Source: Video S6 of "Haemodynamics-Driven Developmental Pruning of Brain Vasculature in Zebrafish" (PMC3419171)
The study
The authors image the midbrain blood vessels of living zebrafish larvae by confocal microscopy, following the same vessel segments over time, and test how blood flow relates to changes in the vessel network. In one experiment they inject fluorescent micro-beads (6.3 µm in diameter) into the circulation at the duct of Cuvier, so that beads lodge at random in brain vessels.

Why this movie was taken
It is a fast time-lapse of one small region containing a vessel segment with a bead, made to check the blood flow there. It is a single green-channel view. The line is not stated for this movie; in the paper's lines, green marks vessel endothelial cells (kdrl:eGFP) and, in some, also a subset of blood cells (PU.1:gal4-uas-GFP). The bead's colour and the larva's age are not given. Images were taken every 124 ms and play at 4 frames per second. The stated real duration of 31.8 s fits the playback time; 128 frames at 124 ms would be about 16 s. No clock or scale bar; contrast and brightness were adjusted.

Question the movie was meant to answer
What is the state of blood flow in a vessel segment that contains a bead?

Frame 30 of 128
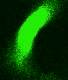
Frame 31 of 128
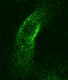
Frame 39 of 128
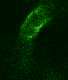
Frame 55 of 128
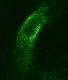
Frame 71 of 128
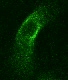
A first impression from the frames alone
Labelled bodies are rare but each is gone within one frame: low cell traffic without visibly slow movement. Bright bodies appear in frames 30, 80, 97 and 123, and each has disappeared in the next frame. A segment slowed by a bead would be expected to hold its few cells for a long time, creeping or rocking in view. Here the passages are infrequent, but no bright body lingers. If these are through-transits, cell entry is reduced far more than speed. Plasma skimming at a partly obstructed inlet, or a leaky seal that admits a cell only occasionally, could produce this. Fast push and pull from one end, or normal flow with sparse labelled cells, would look similar. The frames show the rarity and brevity; the decoupling of flux from speed is inference.

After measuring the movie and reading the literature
Rare, brief blood cells near a vessel bead
Four glowing blood cells each appear for only one frame in a brain vessel next to a bead, which shows that flow is not creeping but cannot show that cell numbers fell more than speed.

First, what is missing: the claim that cell number fell far more than speed needs both quantities in this segment, before and after the bead, with all cells labelled. Neither the movie nor the paper's passages I read supply them.

What is seen is solid. Four of four bright bodies (frames 30, 80, 97, 123) fill part or all of the lumen, far above background, and are gone in the next frame. The residue after frame 80 keeps growing as the vessel shifts, so I treat it as movement. Two dim candidates were overlooked; frame 107 may last two frames and frame 47 is confounded by the shift.

How much does brevity tell? Fig 5H puts the field at about 14 by 19 um, with the bead just outside it. I simulated raster scanning over a range of assumed path and cell lengths. Creeping cells would have lingered. But four single-frame visits fit speeds from about 0.1-0.13 mm/s if flow runs down the image, or about 0.2 if up, to 0.8 mm/s. This includes the paper's averages for segments later pruned (0.24) and unpruned (0.46). Moderate slowing is therefore neither shown nor excluded, and up to 76% of transits could be missed at 0.1-0.46 mm/s.

Video S5, without a bead, is the one available comparison. Of 17 bright cells in its normal branch, 4 last one frame, 10 two and 3 three. So brevity occurs without a bead, but visits here are shorter. The smaller field may explain this; it also weakly favours the reader's view that speed is preserved. A cell in the poorly flowing S5 branch lingers and reverses for five frames, so lingering would be recognised.

Rarity also leans the reader's way: 4 cells in 15.7 s against 17 in 13.3 s. But these are different larvae with mosaic label, in which only some red cells are green, and the lower limb moves in and out of focus every 40 frames.

The paper already uses this movie to show that the bead does not fully block flow, and reports seven such segments spared from pruning. The nearest other bead study I opened, in mouse cortex, follows recanalisation and pruning. Separation of cells from plasma at branches is known from simulation (abstract only).

Sparse labelling and slow sampling of incompletely blocked flow remains the best account (about 75%). A true cell filter at the bead is possible (about 20% as an explanation, 8% as a new finding) but untested in this single segment.

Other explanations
1. Cell entry cut much more than speed (plasma skimming, leaky seal), about 20%. For: 4 bright cells in 15.7 s versus 17 in 13.3 s in S5 (p = 0.001 in a check used a hand count of 18); visits are short; the paper's line scans averaged 100±16 labelled cells per segment in >15,000 lines at 800-850 Hz, about 5/s if all from one run (inference). Against: other larva, unknown label fraction and age, shorter field, missed transits, no baseline, no speed measured. Mechanism untested.
2. Push and pull from one end, about 5%. For: bodies in 80, 97 and 123 (3 of 4) lie in the upper part only; direction unreadable. Against: frame 30 spans 60 rows through the bend; the S5 reversal was a lingering cell; authors score flow as present.
3. Flash, splice or repeated frame, <1%: background unchanged, no identical frames (minimum difference 7.1).
4. Focus movement: <2% for the four bright bodies; possible for frame 47.

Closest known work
PMC3419171 (source, opened): same movie; reports that cells pass the bead, not how rare or brief. PMC5919759 (passages opened): nearest other bead study; microspheres in mouse cortical capillaries, flow checked by line scans, recanalisation and pruning; passages read do not separate cell flux from speed past a partly blocking bead. PMC5747476 (passages opened): zebrafish trunk red-cell flux and speed per fine vessel, with Poisson noise in cell number; no bead, not brain. PMC9204343 (passages opened): microsphere plugging in mouse; no flux/speed split in the passages seen. PMC4552763 (abstract only): simulation in which cells and plasma can separate completely at a branch. Left as new: only the untested flux-speed split at a bead in larval brain.

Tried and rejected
My first statement that S5 cells usually look this brief was too strong: 4 of 17 are single-frame. My first simulation used one scale and cell length; the wider one narrows the allowed slowing if flow is upward. Speed or direction from body length: rejected, lengths run from about 22 to 60 rows and S5 shapes vary too. Events tied to the 40-frame shift: bright events fall at phases 30, 0, 17 and 3; too few to exclude a link. S5-S6 rate comparison is numerically clear but confounded. High-pass noise correlation at lag 40 was contaminated by vessel structure and not used.

